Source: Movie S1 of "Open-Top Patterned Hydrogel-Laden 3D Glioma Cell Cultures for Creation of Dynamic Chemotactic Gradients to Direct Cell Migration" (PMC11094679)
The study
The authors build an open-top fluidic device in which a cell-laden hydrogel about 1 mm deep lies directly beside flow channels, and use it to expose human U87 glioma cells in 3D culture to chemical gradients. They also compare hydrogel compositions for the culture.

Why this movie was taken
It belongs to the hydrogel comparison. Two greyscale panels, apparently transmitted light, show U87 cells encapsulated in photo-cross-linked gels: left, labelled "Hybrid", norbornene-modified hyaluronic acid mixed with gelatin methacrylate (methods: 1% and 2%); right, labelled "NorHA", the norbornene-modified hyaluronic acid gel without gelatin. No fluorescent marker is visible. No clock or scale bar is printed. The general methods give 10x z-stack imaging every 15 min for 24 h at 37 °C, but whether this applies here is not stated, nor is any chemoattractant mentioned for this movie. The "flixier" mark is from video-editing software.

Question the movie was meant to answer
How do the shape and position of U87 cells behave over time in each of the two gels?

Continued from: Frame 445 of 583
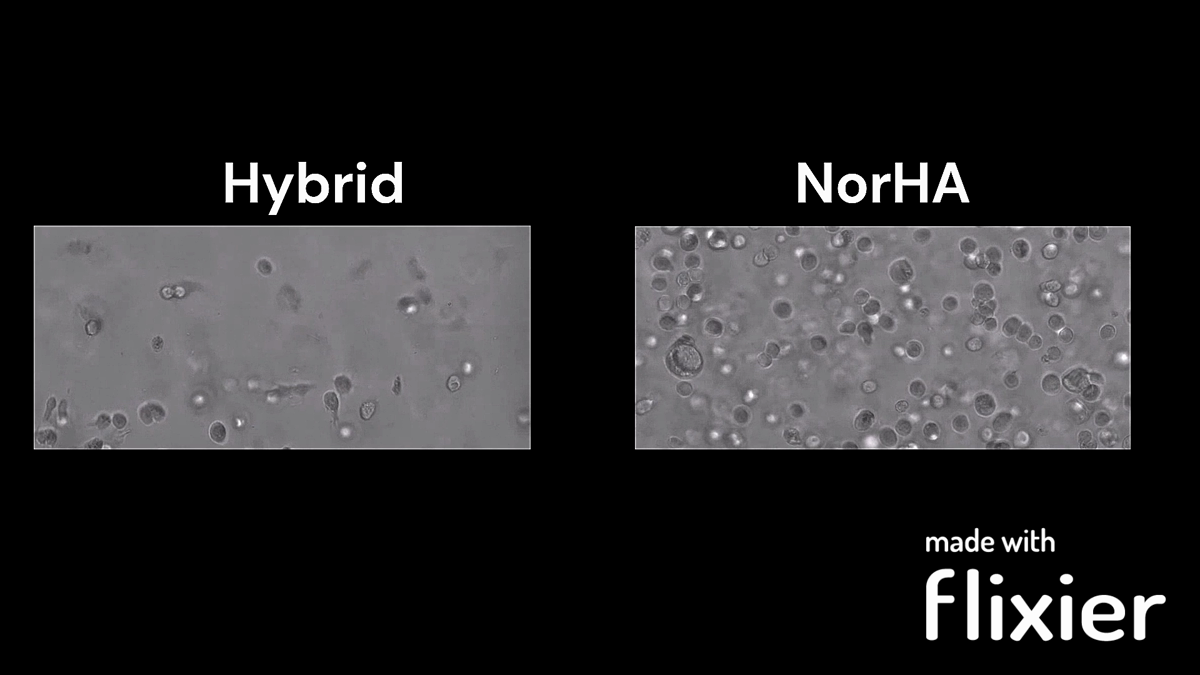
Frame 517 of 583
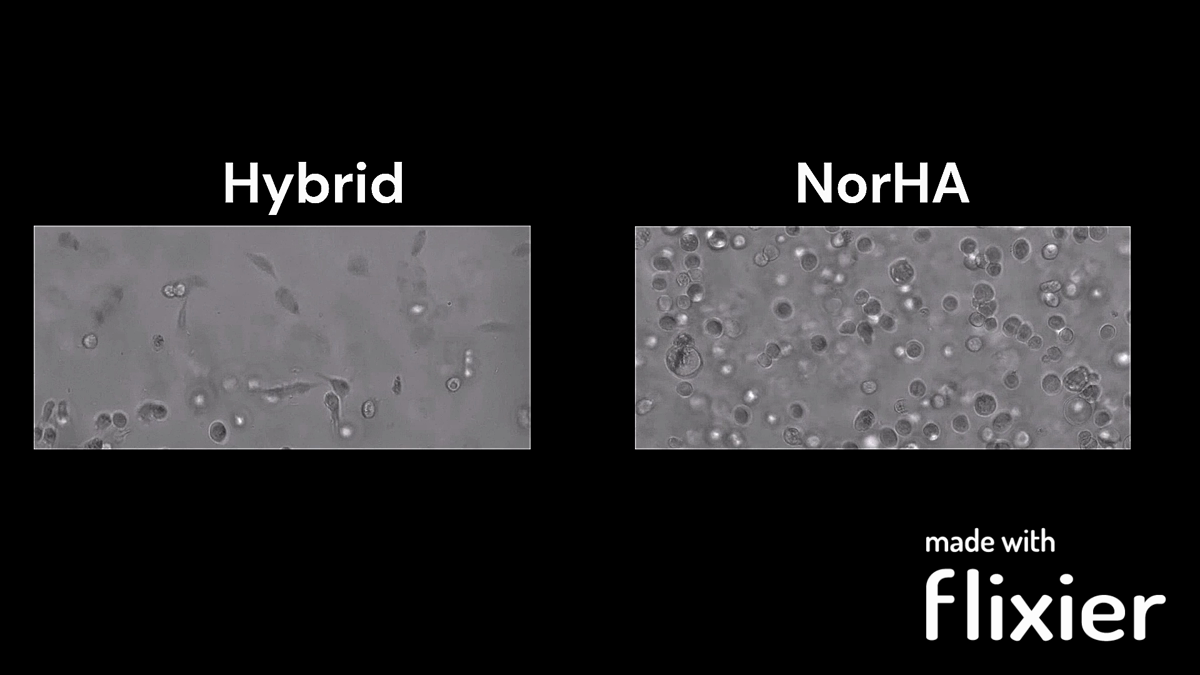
Hybrid-gel cells re-elongate and crawl in this interval, so rounded cells there can regain grip. The dark disc near the top stretches early into a pointed spindle and keeps that form. This adds a real shape change to the focus shift I inferred earlier. The paler cell below it tapers along almost the same line, perhaps following a shared path. One cell at upper right, above the bright spot, narrows and advances toward the edge of the field, while a pale spindle at far right moves outward, fastest at the end. The flat cell near the upper-left corner also crawls outward.

A cell lying against the bright doublet sends out a long process, then moves its body into it, leaving a thin thread to the doublet: front extension, body advance and a stretched rear. The round cell beside the tailed cell becomes triangular, with a lasting process toward the sideways chain. Actin protrusion with new integrin adhesions probably drives both.

The bright body at right becomes two, then three, through fragmentation or separation at different depths; division is unproven.

NorHA single cells stay in place. The left clump's clear space reaches its widest, with dark material pushed to one side, and the swollen cell below the right clump nears twice its original width.

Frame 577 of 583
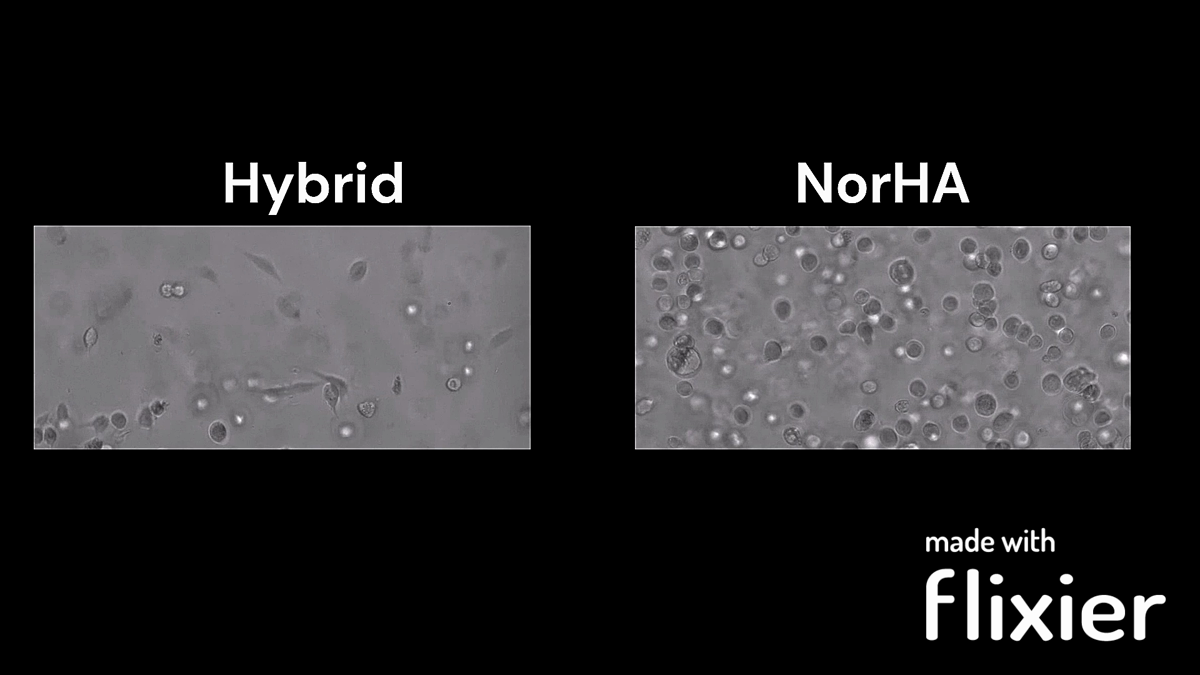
Hybrid-gel cells keep gaining and losing grip as the movie nears its end. The cell below the bright doublet completes its step: its body gathers at the far end of its process, the thread back to the doublet thins and vanishes, and the cell rounds and fades. It has released its rear rather than its front, so it moved away from the doublet, probably also in depth. The bright round cell at the left becomes lemon-shaped with fine end processes, as renewed protrusion and adhesion would produce. The pale cell at upper right lengthens, rounds into a disc, then ends as a slanted oval; without daughters this is contraction and re-extension or tilt, not division.

The two-lobed body at lower left separates into a tapered cell and a dark, ragged one. Sliding apart is likelier than division, since two cells had come together there, but the raggedness suggests blebbing.

In NorHA, two touching cells left of centre become one. The lower shrinks away in about an hour as the upper grows to about 1.7 times its former area, close to the 1.6 expected if equal spheres pool their volumes. Fusion, uptake or reversal of an unfinished division could do this. Other cells hold their places, and the left clump partly refills, then clears again.

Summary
U87 cells elongate and crawl when actin protrusion, myosin contraction and grip on the matrix work together. In other work, gelatin supplies integrin-binding and protease-cleavable sites (PMC12868403) that plain hyaluronic acid lacks, which probably explains the contrast here.

In the hybrid gel, cells reshaped and slowly travelled from the start: by frame 85 the central cell had moved about two cell diameters and the oval above the tapered spindle nearly two, while the large spindles stayed anchored. From frames 85 to 157 the central cell moved two diameters more and the spindles began to shift. Cells pinched into two at about frames 31, 109, 337, 409 and 415, and probably another between 157 and 187. Cells later met, separated, re-extended and crawled, up to frame 577.

In NorHA, cells stayed in place throughout. Most stayed round, but several turned granular, ballooned or faded, from about frame 55 onward. The left clump cleared and refilled inside from the first frames, and two touching cells became one at the end. No clock is printed; both panels change every sixth frame, and the resulting 97 images fit about 24 h at 15 min each.

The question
Hybrid-gel cells are dynamic and varied: they elongate, retract, divide and migrate, although several remain round and fixed. NorHA cells keep their position and mostly their round shape, with local deformation, swelling and breakdown. Between frames 85 and 577, typical net displacement was about one cell diameter in the hybrid gel and about a tenth of one in NorHA, where no intact single cell clearly migrated. The movie clearly answers this descriptive question for these fields; 577 against 1 shows a rearranged hybrid field beside a largely preserved NorHA field.

It only partly explains the difference. Adhesion, stiffness, degradability, crowding, viability and depth are not separated, some hybrid cells may lie on a surface, and each gel has one field.

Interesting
1. Five or six divisions are recognisable among about 30 distinguishable hybrid cells, and none convincingly among about 70 in NorHA. NorHA may block mitotic elongation or the cell cycle, or its cells may be unhealthy. Poor adhesion alone may not be enough, since cancer cells can push open space for division in non-adhesive, non-degradable alginate (PMC7887597). I am fairly sure of the hybrid divisions, less sure of their absence in NorHA. Test with a histone reporter, EdU and live/dead staining, then add RGD peptide or soften NorHA.

2. Within the hybrid gel, some cells, such as the round one at the lower edge, barely change while neighbours crawl. They could be quiescent, dying or in denser or gelatin-poor pockets. The difference is clear, the cause unknown. Test with fluorescent gelatin, local stiffness mapping, a viability dye and depth-resolved tracking.

3. The left NorHA clump is clear inside at frames 19–61, granular from about 85 to 250, then clears again, most widely near 481–511. Several single NorHA cells also swell into clear rings and then fade or collapse. Reversible vacuolation or swelling, or slow degeneration, could do this; in other work, extreme vacuolation ends in rupture of glioblastoma cells (PMC6335761). I am confident of the changes, not of the cause. Test with membrane, fluid-phase and lysosome dyes, caspase reporters, confocal stacks and osmotic shifts.

4. The NorHA pair that becomes one at frames 553–577 may show fusion, uptake or an unfinished division reversing. My confidence is moderate for the merging, low for the mechanism. Test with two-colour cytoplasmic and nuclear labels.

